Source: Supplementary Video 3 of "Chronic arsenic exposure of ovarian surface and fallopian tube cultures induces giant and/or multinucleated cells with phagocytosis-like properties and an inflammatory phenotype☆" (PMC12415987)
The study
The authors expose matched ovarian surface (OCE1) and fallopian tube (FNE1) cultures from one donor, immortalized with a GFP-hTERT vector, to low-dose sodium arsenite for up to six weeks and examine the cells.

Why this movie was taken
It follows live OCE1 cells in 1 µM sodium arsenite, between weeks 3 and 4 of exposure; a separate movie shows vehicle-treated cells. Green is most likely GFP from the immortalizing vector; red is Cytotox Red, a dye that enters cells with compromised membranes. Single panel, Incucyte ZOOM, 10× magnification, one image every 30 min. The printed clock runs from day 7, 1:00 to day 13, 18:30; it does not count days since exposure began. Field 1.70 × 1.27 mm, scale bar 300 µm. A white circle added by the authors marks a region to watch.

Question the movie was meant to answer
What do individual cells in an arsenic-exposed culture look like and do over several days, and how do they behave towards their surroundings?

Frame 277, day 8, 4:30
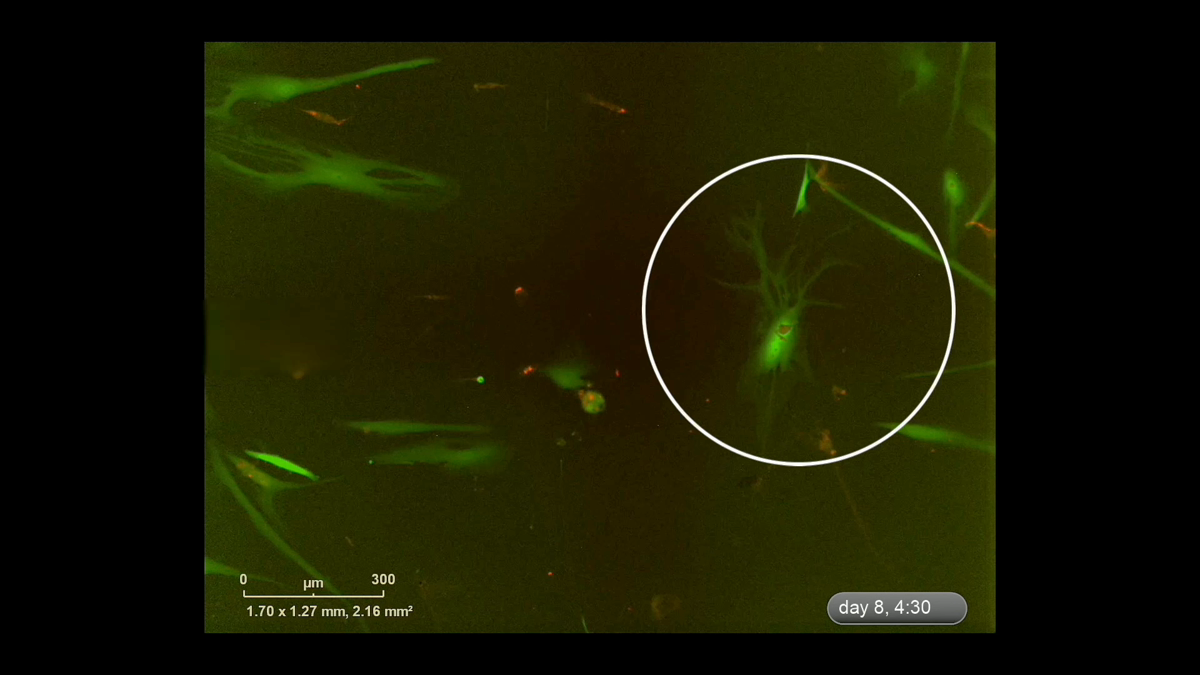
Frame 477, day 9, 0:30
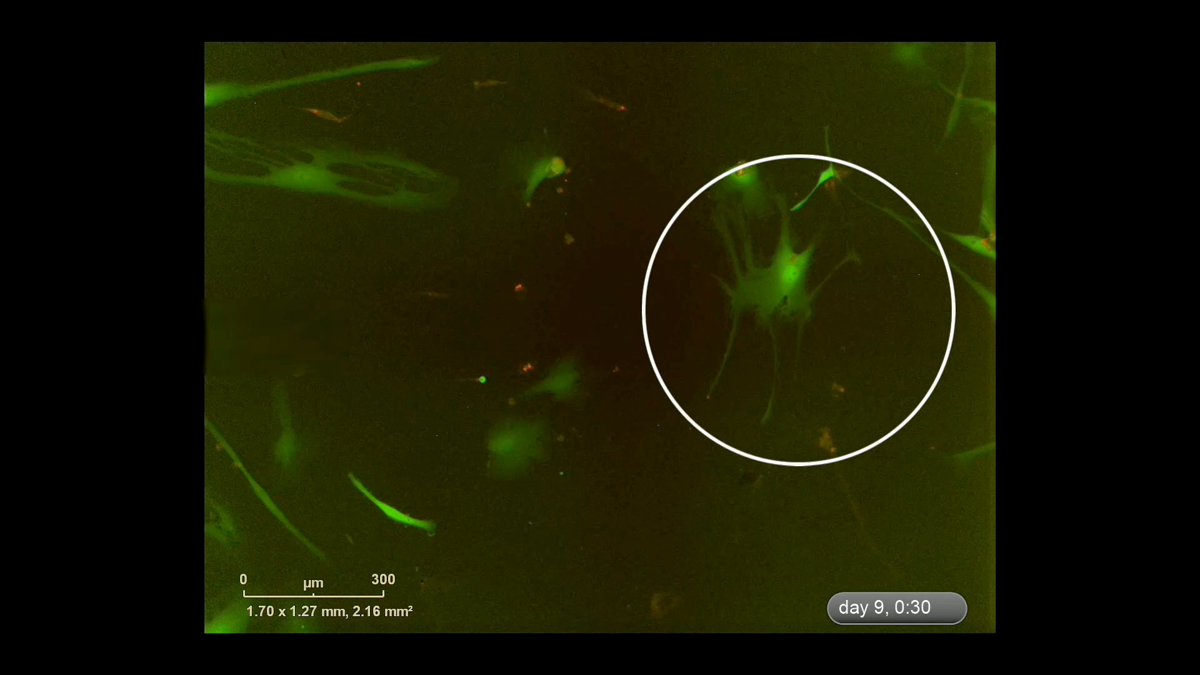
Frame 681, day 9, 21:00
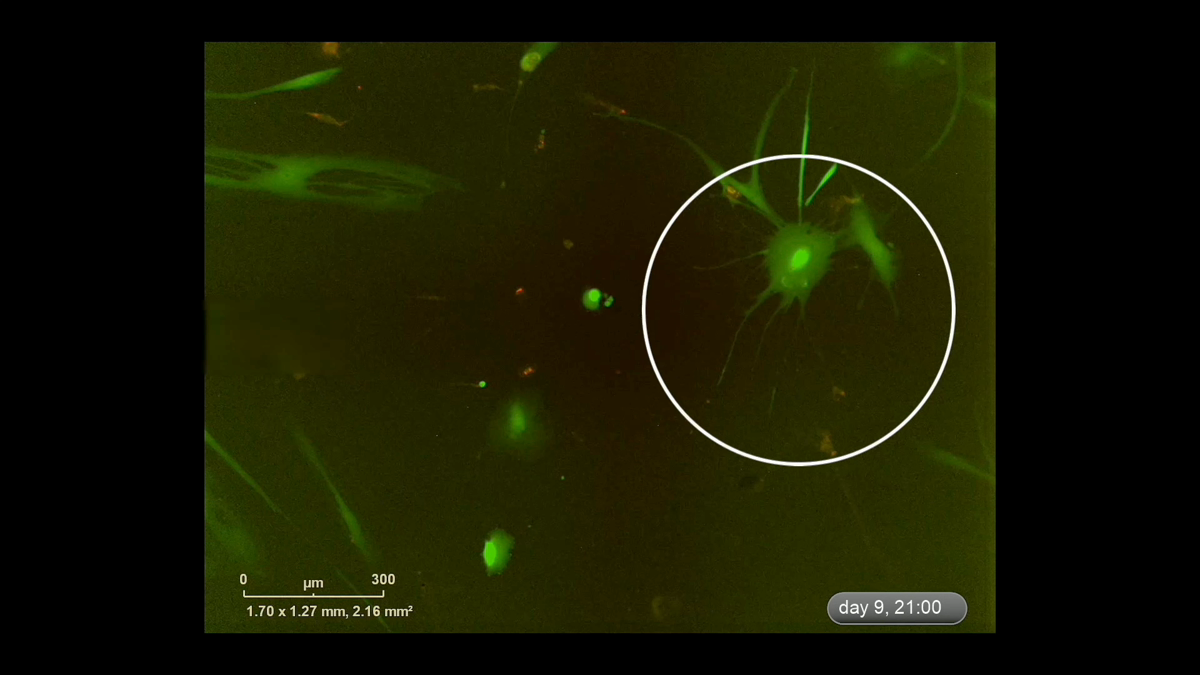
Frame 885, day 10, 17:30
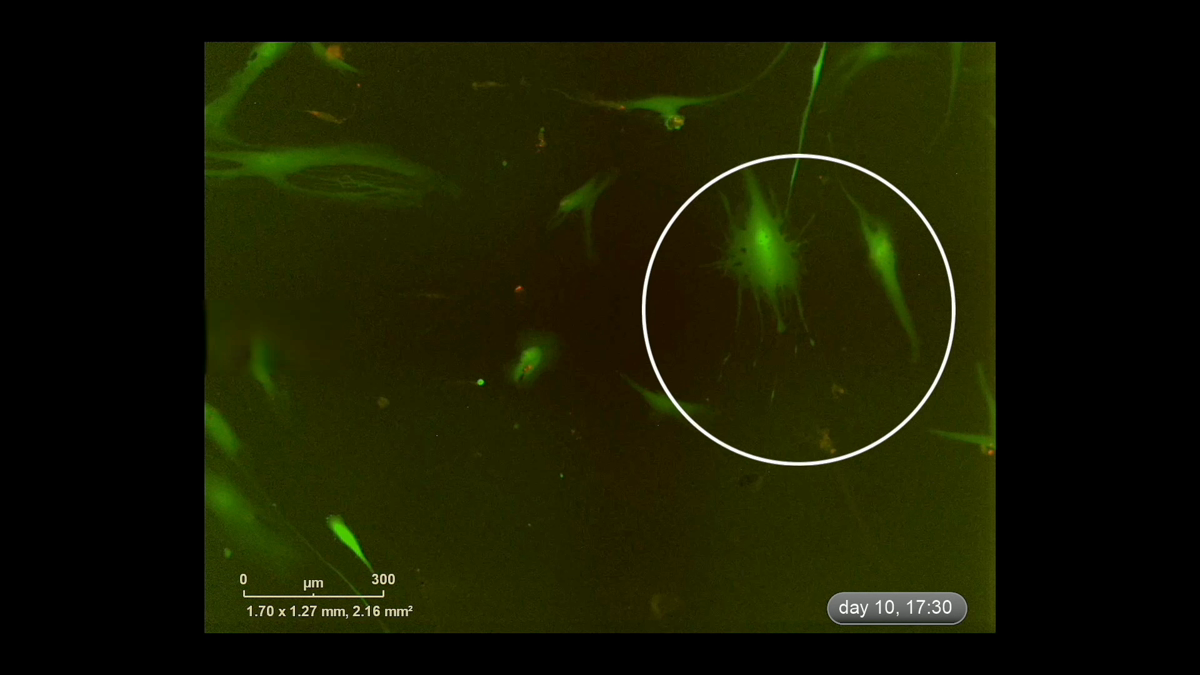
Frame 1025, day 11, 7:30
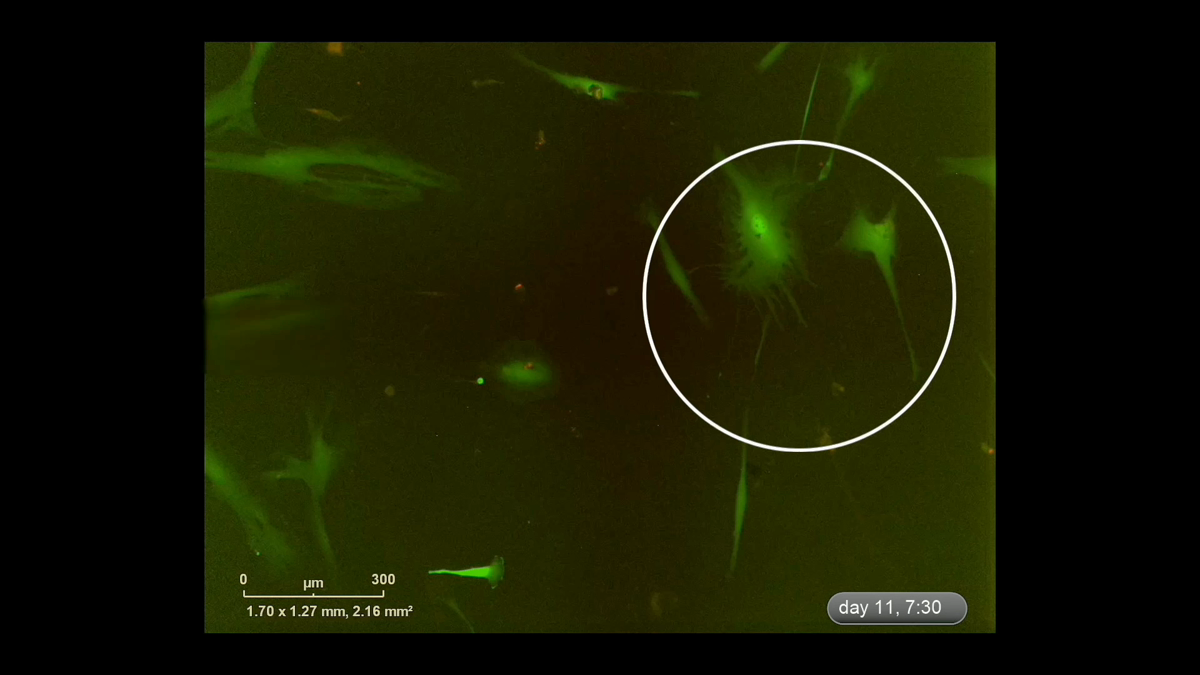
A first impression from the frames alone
A corpse seems to be relayed: carried for days by one cell, then taken over and enclosed by another that already holds cargo. Seen: the crescent cell collapses on day 7, a migrating cell reaches the rounded dye-positive corpse and takes it about 500 µm by day 9, 0:30 and further until it leaves view on day 10. After the field jump a rounded dye-positive corpse appears near that place, shared by a thin, faint cell and the debris-bearing cell. The faint cell withdraws on day 12 (3:30–5:30). The other cell holds the corpse at its end for most of a day, then draws it in beside its first cargo, each outlined by GFP, by about 23:30. Known: tissue cells can engulf dead neighbours. Inference: one cell can bind and transport a corpse without finishing engulfment, and hand it to a more capable cell. Corpse identity across the gap rests on position and look.

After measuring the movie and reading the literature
Dead cell dragged far, later held by two
In an arsenic-exposed human ovarian surface culture, one crawling cell dragged a neighbour's corpse about 0.75 mm, and two days later a corpse near the same place was held by two cells until one withdrew and the other appeared to enclose it; whether it was the same corpse was not filmed.

The limit comes first: the corpse was out of view for about 45 hours, so a relay of one body was never filmed. What the movie holds is one carriage and one two-cell hold.

A spread crescent cell becomes a large rounded red-green corpse between frames 148 and 154. Hours later a faint motile neighbour reaches it, and the pair travel together. The corpse moves 564 µm by day 9, 0:30, and 751 µm from pick-up to near the top edge, while a fixed speck stays within 7 µm. The cell is moving the corpse. At frames 520-562 it hangs nearly free, with GFP on 10-18% of its edge; later it shows a bright rim, so the carrier may have been engulfing it when it left view.

It leaves just before day 10, 2:00. On day 11 at 22:30 the field jumps 256 µm after plate handling and shows a corpse about 90 µm from the last sighting, touched by two living cells. The faint one withdraws at about 2:00-4:00 on day 12. The other, whose own earlier cargo can be followed from day 8, holds the corpse at its tip for about 16 hours, then grows a collar, and by about 23:00 both bodies are outlined in green.

Several measurements weaken the reader's story. Edge coverage in the enclosing cell (0.44-0.46) is no higher than the carrier reached (up to 0.51), so enclosure rests on the images and not on that number. The colour match across the gap (0.63 and 0.67) shifts to 0.47-0.64 and 0.50 when centres are found automatically. A loose orange body did vanish at the plate handling, although its colour rules it out as the corpse. No relay was seen in the five other movies, carriage there could not be measured validly, and vehicle fields are too dense to compare. I give the same-body reading 60%, the relay 55%, and the relay from the first carrier 40%. Cause, the recipient's supposed greater capacity, and any effect of arsenic are untested.

The paper reports engulfment by giant cells and circles one, but not dragging or a change of holder. Dragging by non-professional phagocytes is known: cultured astrocytes adhere to corpses and pull them in, and one video describes a corpse pulled by a neuron that dies, after which an astrocyte collects both. Zebrafish epithelium pushes corpses. What remains is the distance, the days-long duration and a living cell giving way to another, each seen once.

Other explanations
1) Two different corpses (about 40%). For: 45 h unseen; plate handling at the jump, when a loose orange body near (338,55) disappeared; R/G match depends on a few pixels. Against: 90 µm separation and similar size; the orange body is redder than green (raw R 97, G 76; corpse R 86, G 111), so it is not that body. 
2) The first carrier had internalised the corpse by exit, so 'without finishing engulfment' fails late (about 30%). For: bright rim at 616-688 and coverage up to 0.46 there, equal to the recipient's enclosed value. Against: nearly free at 520-562. 
3) The faint day-12 cell only lay over the corpse (about 25%). For: widefield 10x. Against: its edge is drawn to the corpse in successive frames before it withdraws. 
4) Drift or flow moved the first corpse (under 3%): the fixed speck stayed within 7 µm. 
5) Green outline is overlap, not enclosure (about 25%). For: coverage values also reached without enclosure. Against: a collar that grows over hours and resembles the outline of the first cargo. 
6) Red-green overlap makes dye positivity uncertain; sudden rounding and immobility before contact still indicate death.

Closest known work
NEAREST: PMC3312890 (opened by passages). Astrocytes in culture adhere to dead cells with their processes and drag them to the cell body before engulfing; in its Video S5 a neuron pulls a corpse in, dies, and both corpses are then collected by an astrocyte. Same: dragging by non-professional phagocytes, and a corpse held by one cell ending with another. Differs: its astrocytes did not migrate and its neuron died; here the carrier itself crawls, over 0.75 mm in two days, and on day 12 a living cell withdraws. 
PMC13522565 (opened by passages): zebrafish epithelial arms push and disperse apoptotic targets, giving cooperative clearance, citing Hoijman et al. 2021 (not opened). Same: moving corpses without eating them. Differs: pushing in an embryo epithelium. 
PMC7612538 (opened by passages): several fly macrophages often needed for one fragmenting corpse; loaded macrophages keep eating. Differs: professional phagocytes, minutes, fragments. 
PMC9632905 (opened by passages): senescent MCF-7 cells engulf neighbours; no carriage or transfer in those passages. 
PMC5712531, PMC11390485 (openings only): efferocytosis by tissue cells is established. 
LEFT AS NEW: the distance and duration of carriage by one crawling cell, and a living-cell-to-living-cell change of possession, one event each.

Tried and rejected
Phase correlation of the field jump locked on the overlay; template matching replaced it, 1 of 5 templates mismatched and 1 gave 114 px. A red-minus-green tracker for Videos 1 and 5 failed its positive control, slipping from the main corpse to the giant cell's cargo, so its numbers are not used as evidence. The earlier red tracker also lags or slips in places, so path length is approximate; net distance agrees with hand-placed points, one of which (frame 301) missed the corpse and is discarded. Edge coverage does not separate enclosed from overlapping states. R/G match found weakly specific. The orange body as source of the day-12 corpse was rejected on colour and form. No repeated frames.

